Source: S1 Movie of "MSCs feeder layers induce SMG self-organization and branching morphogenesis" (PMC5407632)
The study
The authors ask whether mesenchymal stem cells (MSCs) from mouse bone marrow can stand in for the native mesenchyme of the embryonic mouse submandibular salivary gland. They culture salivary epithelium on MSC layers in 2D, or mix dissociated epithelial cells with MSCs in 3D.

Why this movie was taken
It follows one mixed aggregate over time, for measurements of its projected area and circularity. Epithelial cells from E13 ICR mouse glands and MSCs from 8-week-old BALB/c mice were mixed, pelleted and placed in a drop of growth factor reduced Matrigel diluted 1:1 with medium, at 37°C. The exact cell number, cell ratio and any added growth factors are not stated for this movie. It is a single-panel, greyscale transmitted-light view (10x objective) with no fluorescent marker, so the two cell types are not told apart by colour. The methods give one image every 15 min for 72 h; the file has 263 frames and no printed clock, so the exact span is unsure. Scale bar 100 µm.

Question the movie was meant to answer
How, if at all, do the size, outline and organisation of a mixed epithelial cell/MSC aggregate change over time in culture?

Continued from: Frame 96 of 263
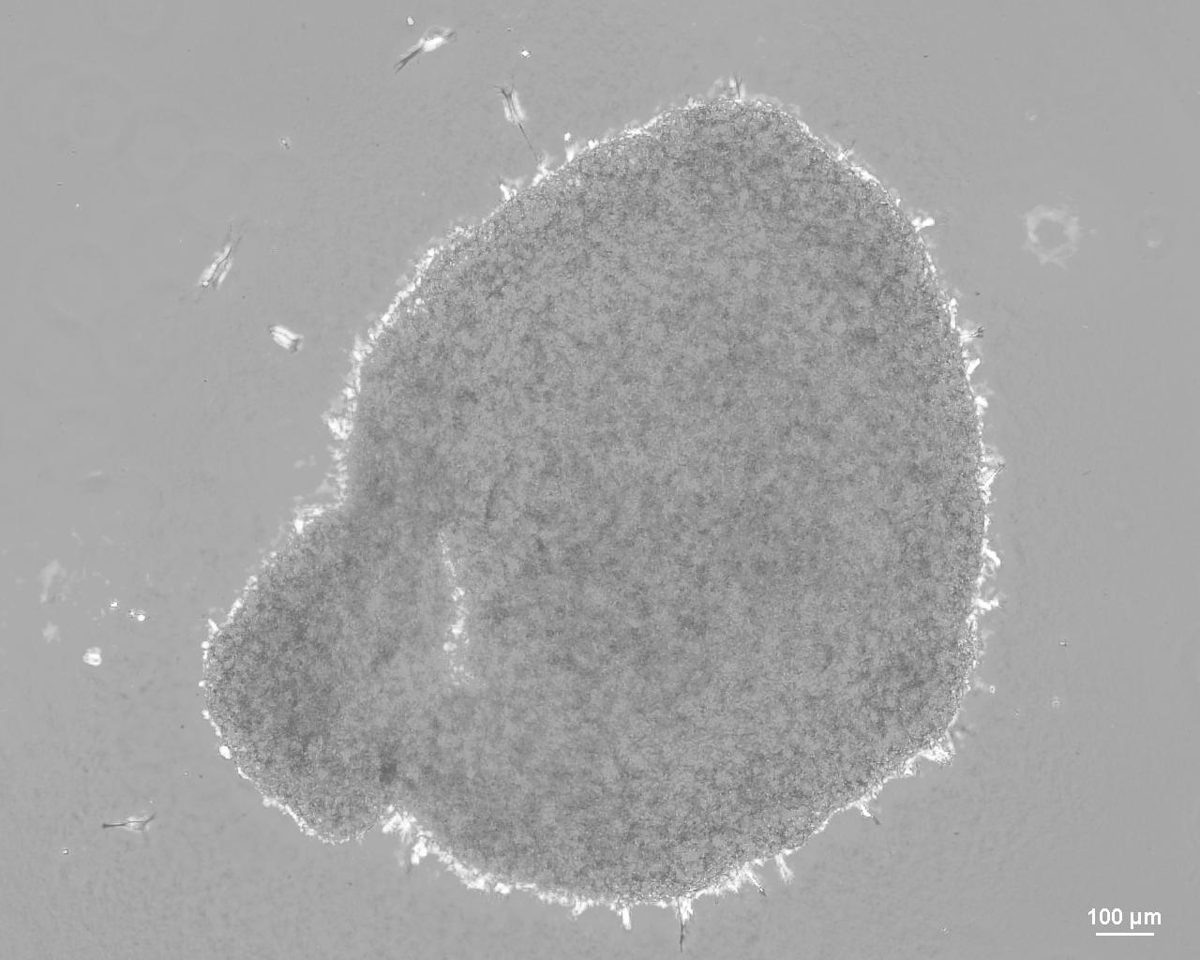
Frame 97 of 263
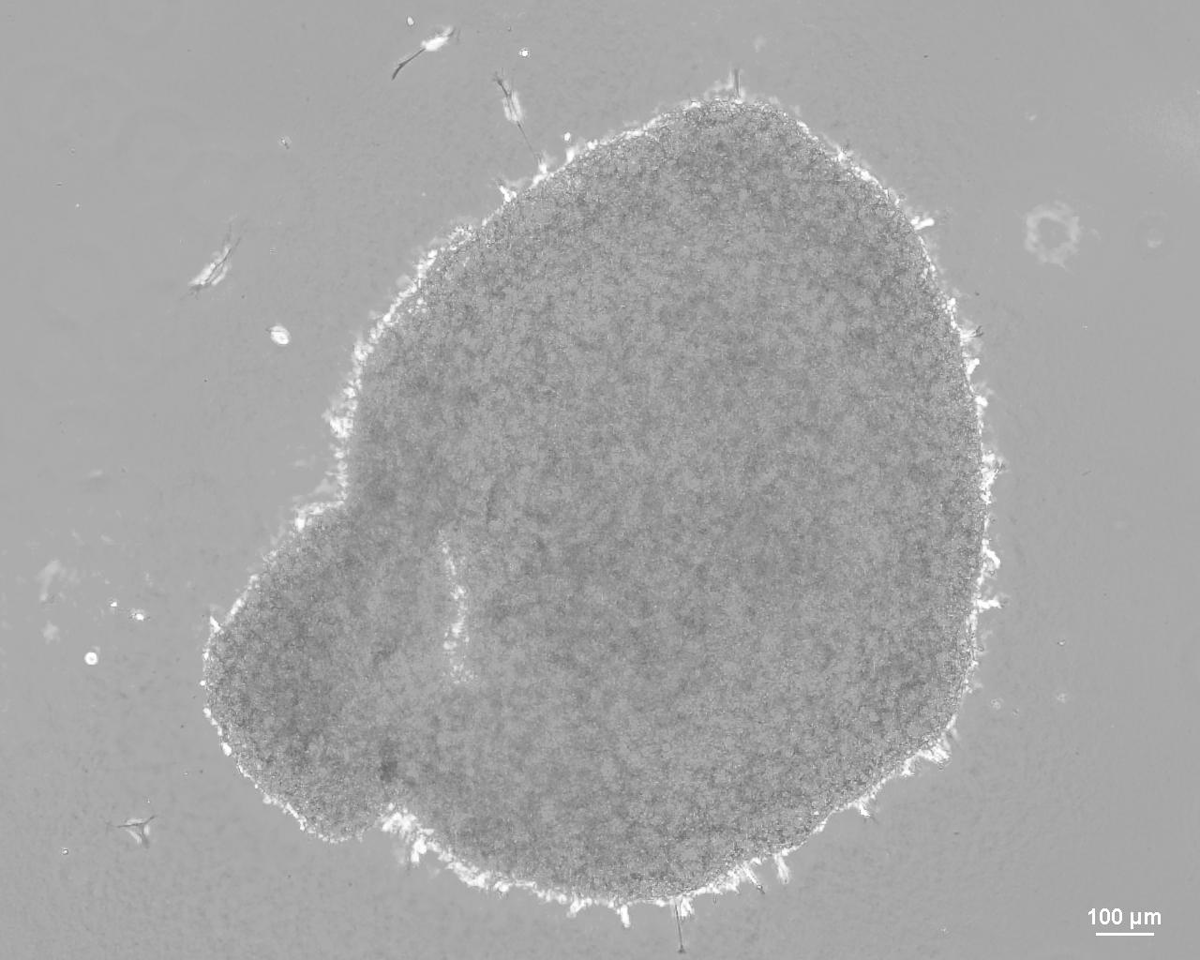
The aggregate itself scarcely changes over this single interval (nominally 15 min). Its margins hold to within a few micrometres, and the strip along the old hole and both outer notches persist. That is compatible with the slow contraction seen over the preceding hours, which is too small to judge from one step.

The isolated cells in the gel are remodelling much faster than the tissue. The cell that left the upper-left flank advances its forked front roughly 10-15 µm, still trailing a thin process. Beyond the lobe, the spindle cell shortens its outward process, becomes three-pronged and shifts toward the aggregate, so not all movement is outward. Such cycles of extension and retraction probably reflect actin-driven protrusion and traction on the matrix.

The more compact of the two separated bodies becomes a smooth, bright oval and shifts slightly outward. It has probably released much of its adhesion; rounding for division is possible, but no division is visible. No buds appear.

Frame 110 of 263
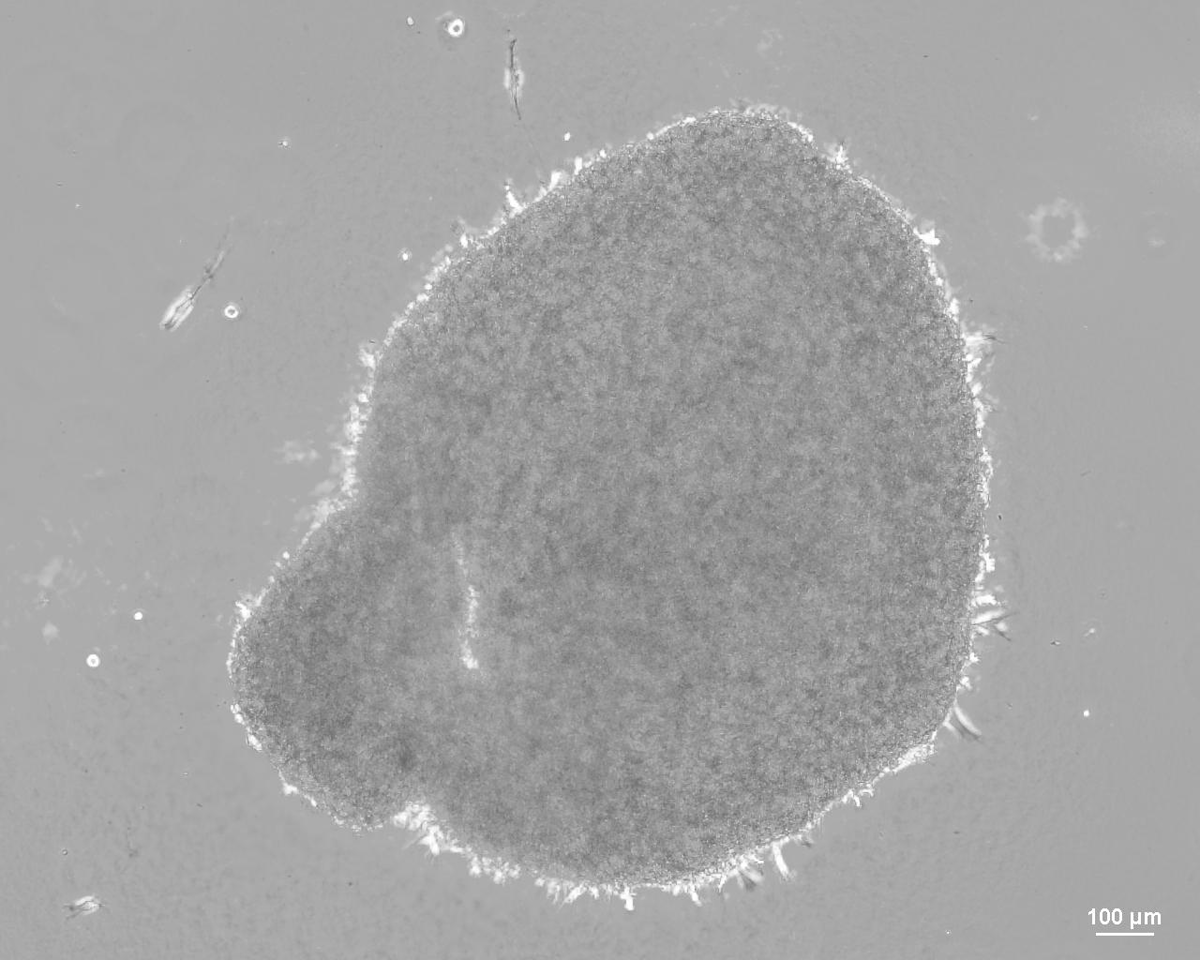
The aggregate keeps contracting at roughly its earlier pace. Over about 3.25 h (nominal) the lobe's outer edge draws in about 45 µm and the top and lower margins about 20-25 µm, while the right edge holds. The strip along the old hole moves with the lobe by only about half as much, so the lobe itself is shortening as well as being pulled along, probably through tension shared across cell junctions. The strip also narrows, consistent with continued knitting. Both notches persist, and no buds appear.

Individual cells escape this pull. The cell from the upper-left flank moves farther out and loses its trailing link to the margin. The three-pronged cell beyond the lobe travels about 160 µm outward, so its earlier inward shift was temporary. The bright oval body meets its elongated neighbour, then rounds up beside it without visibly dividing, which weakens that reading of its rounding. Curved spindle cells project from the lower right edge, suggesting continuing mesenchymal-like exit, though identity remains unproven.

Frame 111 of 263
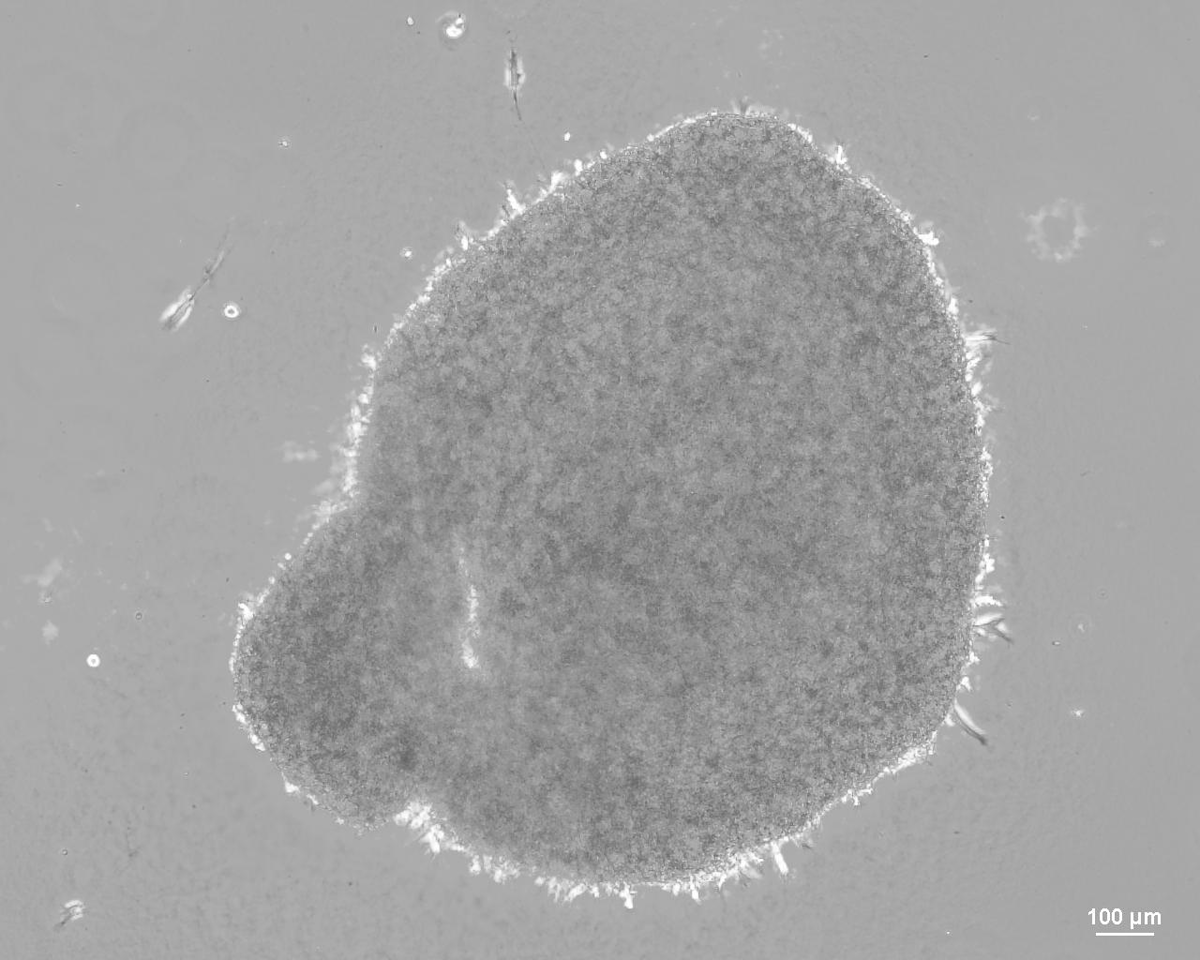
The aggregate barely changes over this one interval (nominally 15 min). The lobe's outer edge draws in by at most several micrometres, while the other margins, the strip along the old hole and both notches hold. This fits continuing slow contraction but is too small to establish it. The interior looks more coarsely mottled, but the change appears across the whole mass at once, so a focus shift is more likely than cell sorting or new epithelial structure.

Individual cells remain active. A curved spindle cell on the lower right edge reaches roughly 15-20 µm farther into the gel. The formerly three-pronged cell beyond the lobe becomes more compact and shifts about 20 µm farther outward, probably retracting its trailing attachments as it pulls itself along the matrix. The elongated cell and its rounded neighbour stay in place, with no visible division. Outward movement is therefore limited to a few cells, and no buds appear.

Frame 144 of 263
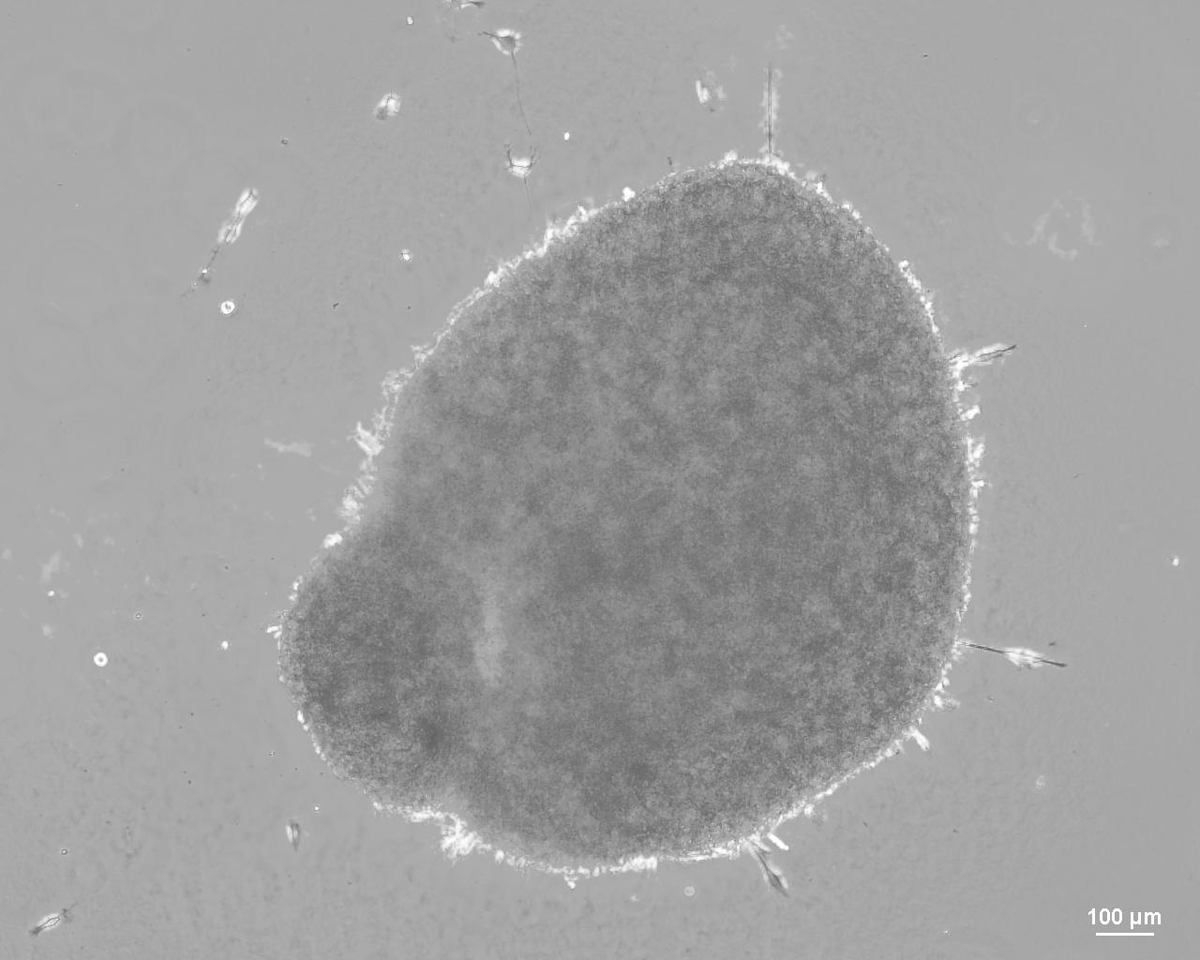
The aggregate keeps contracting, and the pull now spreads beyond the lobe. Over about 8 h (nominal) the lobe's outer edge moves in steadily by about 80 µm. The top falls by a similar amount, fastest in the last few hours, when the previously stable right edge also yields by about 25 µm. The old strip loses its bright rounded cells and becomes a faint band, suggesting they have flattened or integrated as the walls join. The lower notch shallows, so the outline is becoming rounder.

The interior darkens steadily and its fine, cell-scale texture fades, which leaves the coarse mottling easier to see although its own contrast hardly changes. Thickening and tighter packing explain this without any new clustering, so it is not evidence of cell sorting.

Cell exit also increases. A cell leaves the upper-left margin on a forked front and another leaves near the apex, while spindle-like processes at the apex and right edge reach about 150 µm or more into the gel. This is mesenchymal-like invasion, probably by MSCs. The elongated cell draws up, lengthens again and becomes two linked bodies within about 3 h, probably by division. Both end beyond the rounded neighbour, which stays behind. No epithelial buds appear.

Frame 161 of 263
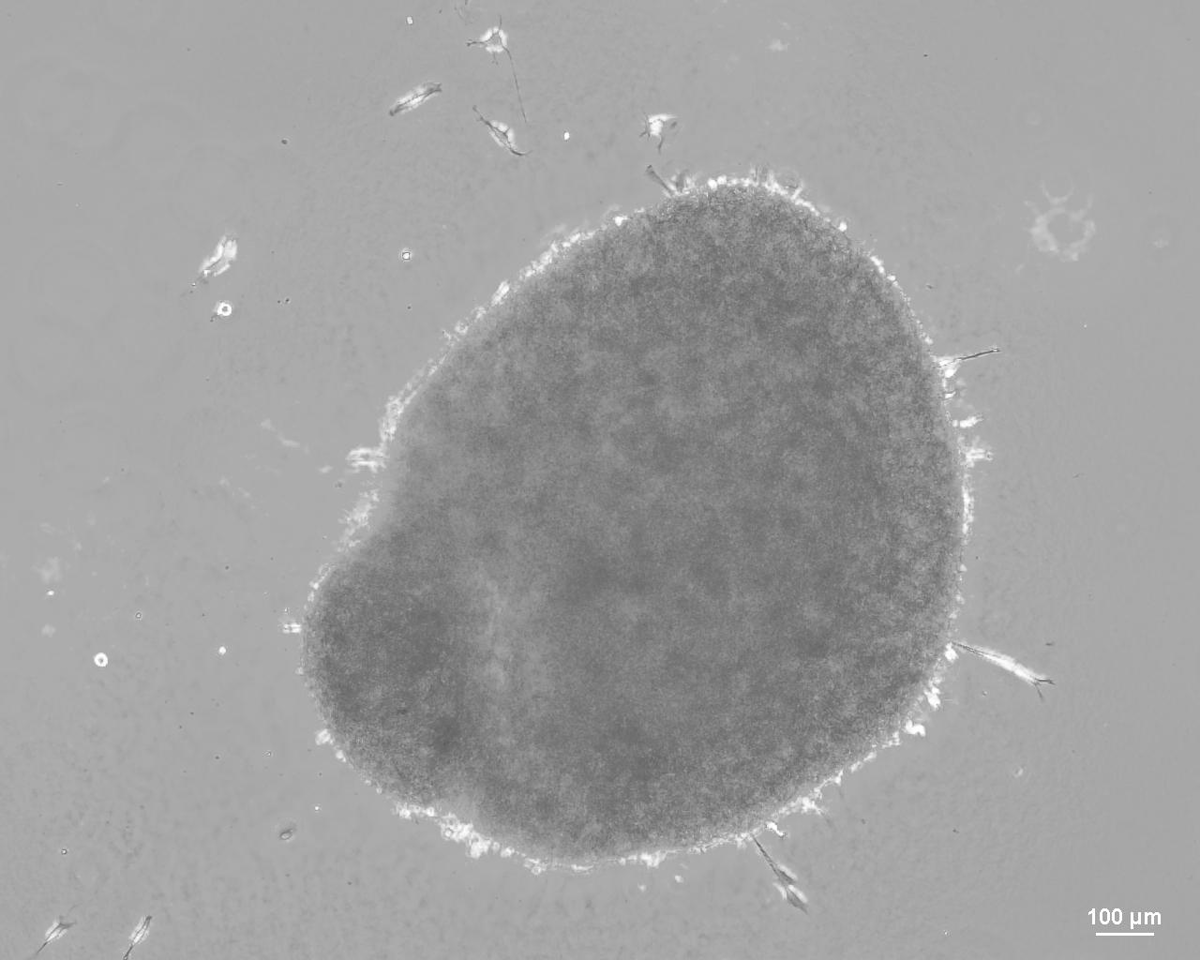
The aggregate keeps contracting at close to its earlier pace. Over about 4.25 h (nominal) the lobe's outer edge draws in by 35-40 µm, the apex by about 30 µm and the upper right flank by about 25 µm, while the lower margin moves little. The faint band at the old hole broadens and loses its sharp edges, suggesting that its walls are merging into continuous tissue. The lower notch shallows further but the upper one persists. The interior mottling softens as the mass darkens, without resolving into borders, buds or lumens, so sorting is still unproven.

Individual cells show no uniform outward invasion. The long apical process disappears midway, probably by retraction, and a thin new one grows beside it. A free cell beyond the apex travels about 90 µm back toward the mass, and the two bodies of the upper-left pair draw together and move back toward their rounded neighbour. In contrast, the cell from the upper-left flank moves farther out and the lower right spindle cell advances. Reversible protrusion and matrix traction probably underlie both directions.

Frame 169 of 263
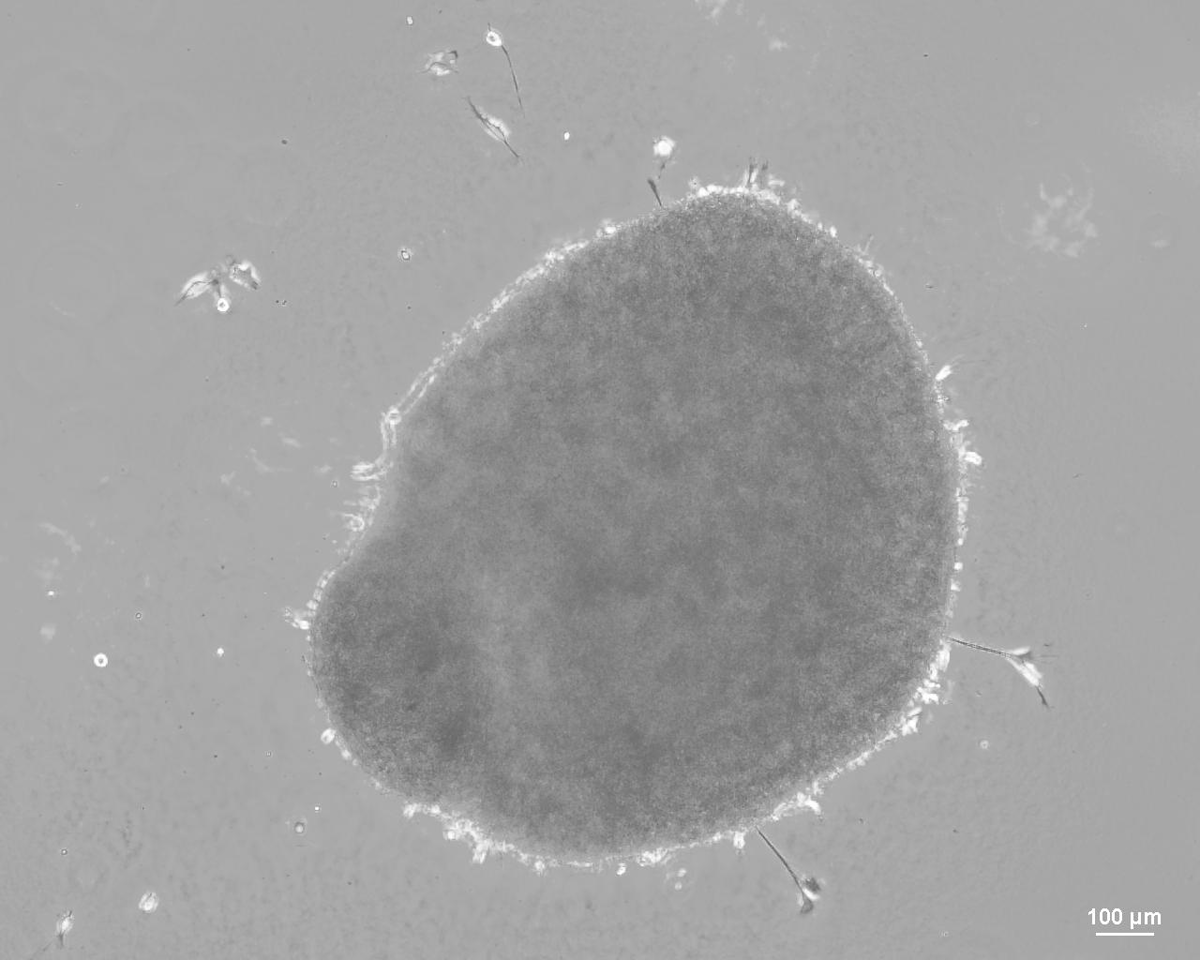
The aggregate is still contracting, perhaps a little more slowly. Over about 2 h (nominal) the lobe's outer edge and the apex draw in by about 10-15 µm each, while the right and lower margins shift by less or similar amounts. The lower notch is now nearly flush with the outline and the band at the old hole fades further, so the lobe is probably integrating into one continuous tissue. The upper notch persists. Interior mottling does not resolve into buds or lumens.

Marginal cells both advance and withdraw. Two spindle cells on the lower right move their bodies or broadened fronts into the gel while thin processes still tether them to the margin, whereas the upper right process retracts within about an hour. Beyond the upper-left flank one free cell travels about 80 µm farther out, the cell that left that flank most recently stays in place, and a third, trailing a long process, rounds into a sphere by the end. The free cell beyond the apex rounds up nearer the mass.

The two bodies of the upper-left pair reach the rounded neighbour and splay to either side of it. They were separate beforehand, so this is contact and respreading rather than a branched cell or a new division.

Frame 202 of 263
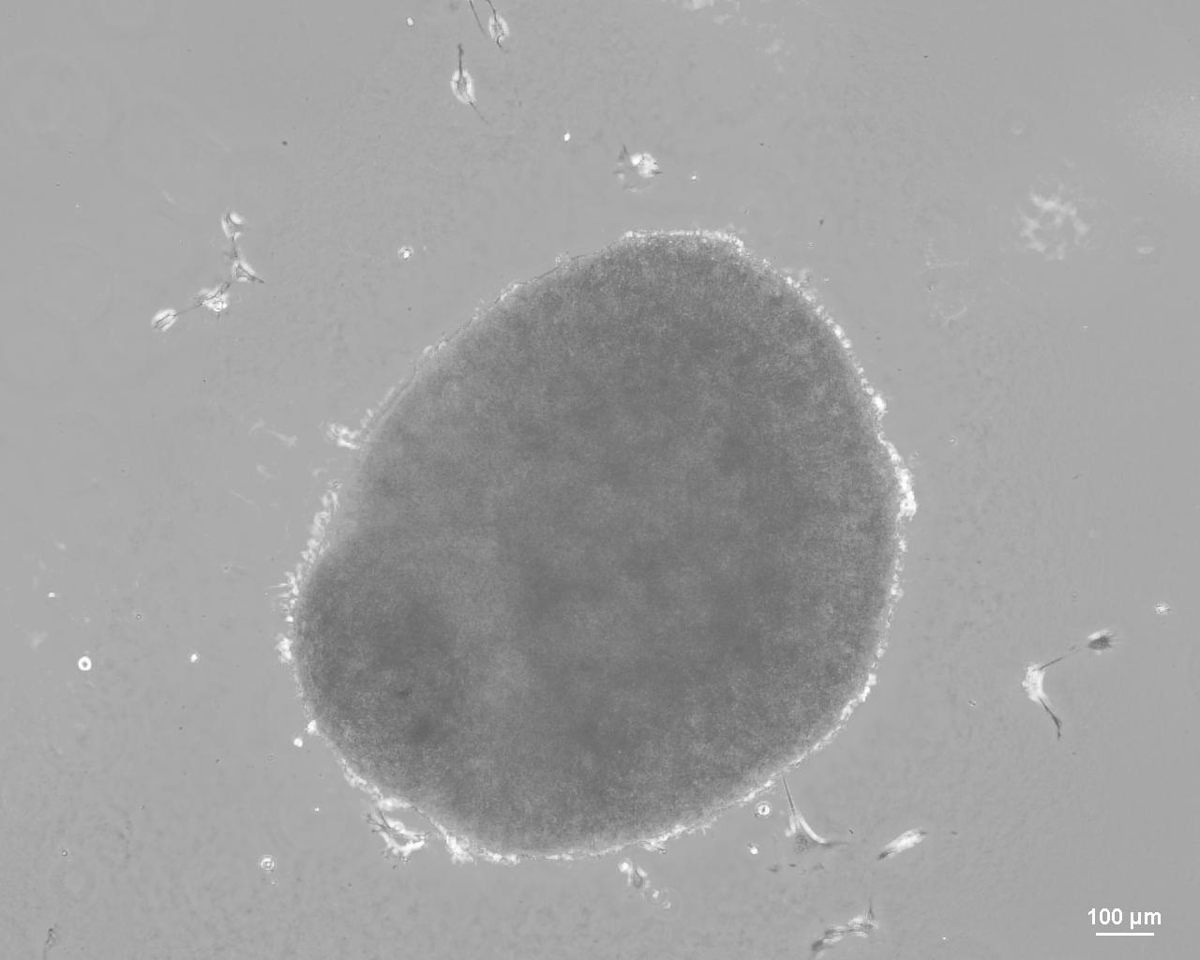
The aggregate keeps contracting and rounding, but the main mass is now the part that yields. Over about 8 h (nominal) the right edge draws in by about 100 µm, mostly in the second half, and the apex by about 70 µm. The lobe's outer edge holds, then shifts outward by about 30 µm. Loose cells in the gel beyond the lobe move outward with it, so this probably reflects the whole mass sliding in its gel rather than lobe growth. Some of the movement is jerky, with a step of about 12 µm in one interval about 5 h in, as expected if attachments release. The upper notch nearly flattens and apical spikes withdraw, as expected if surface tension smooths the border. The lobe stays darker, with no buds.

Mesenchymal-like exit continues. Both lower right spindle cells lose their tethers, one resolves into two linked bodies, and new cells follow from that flank. The free cell beyond the apex moves out, then back.

In the upper-left group, one of the two elongated bodies rounds up for about 45 min, then splits into two that move apart, which is the clearest sign of division so far. The group then spreads into about four linked bodies.

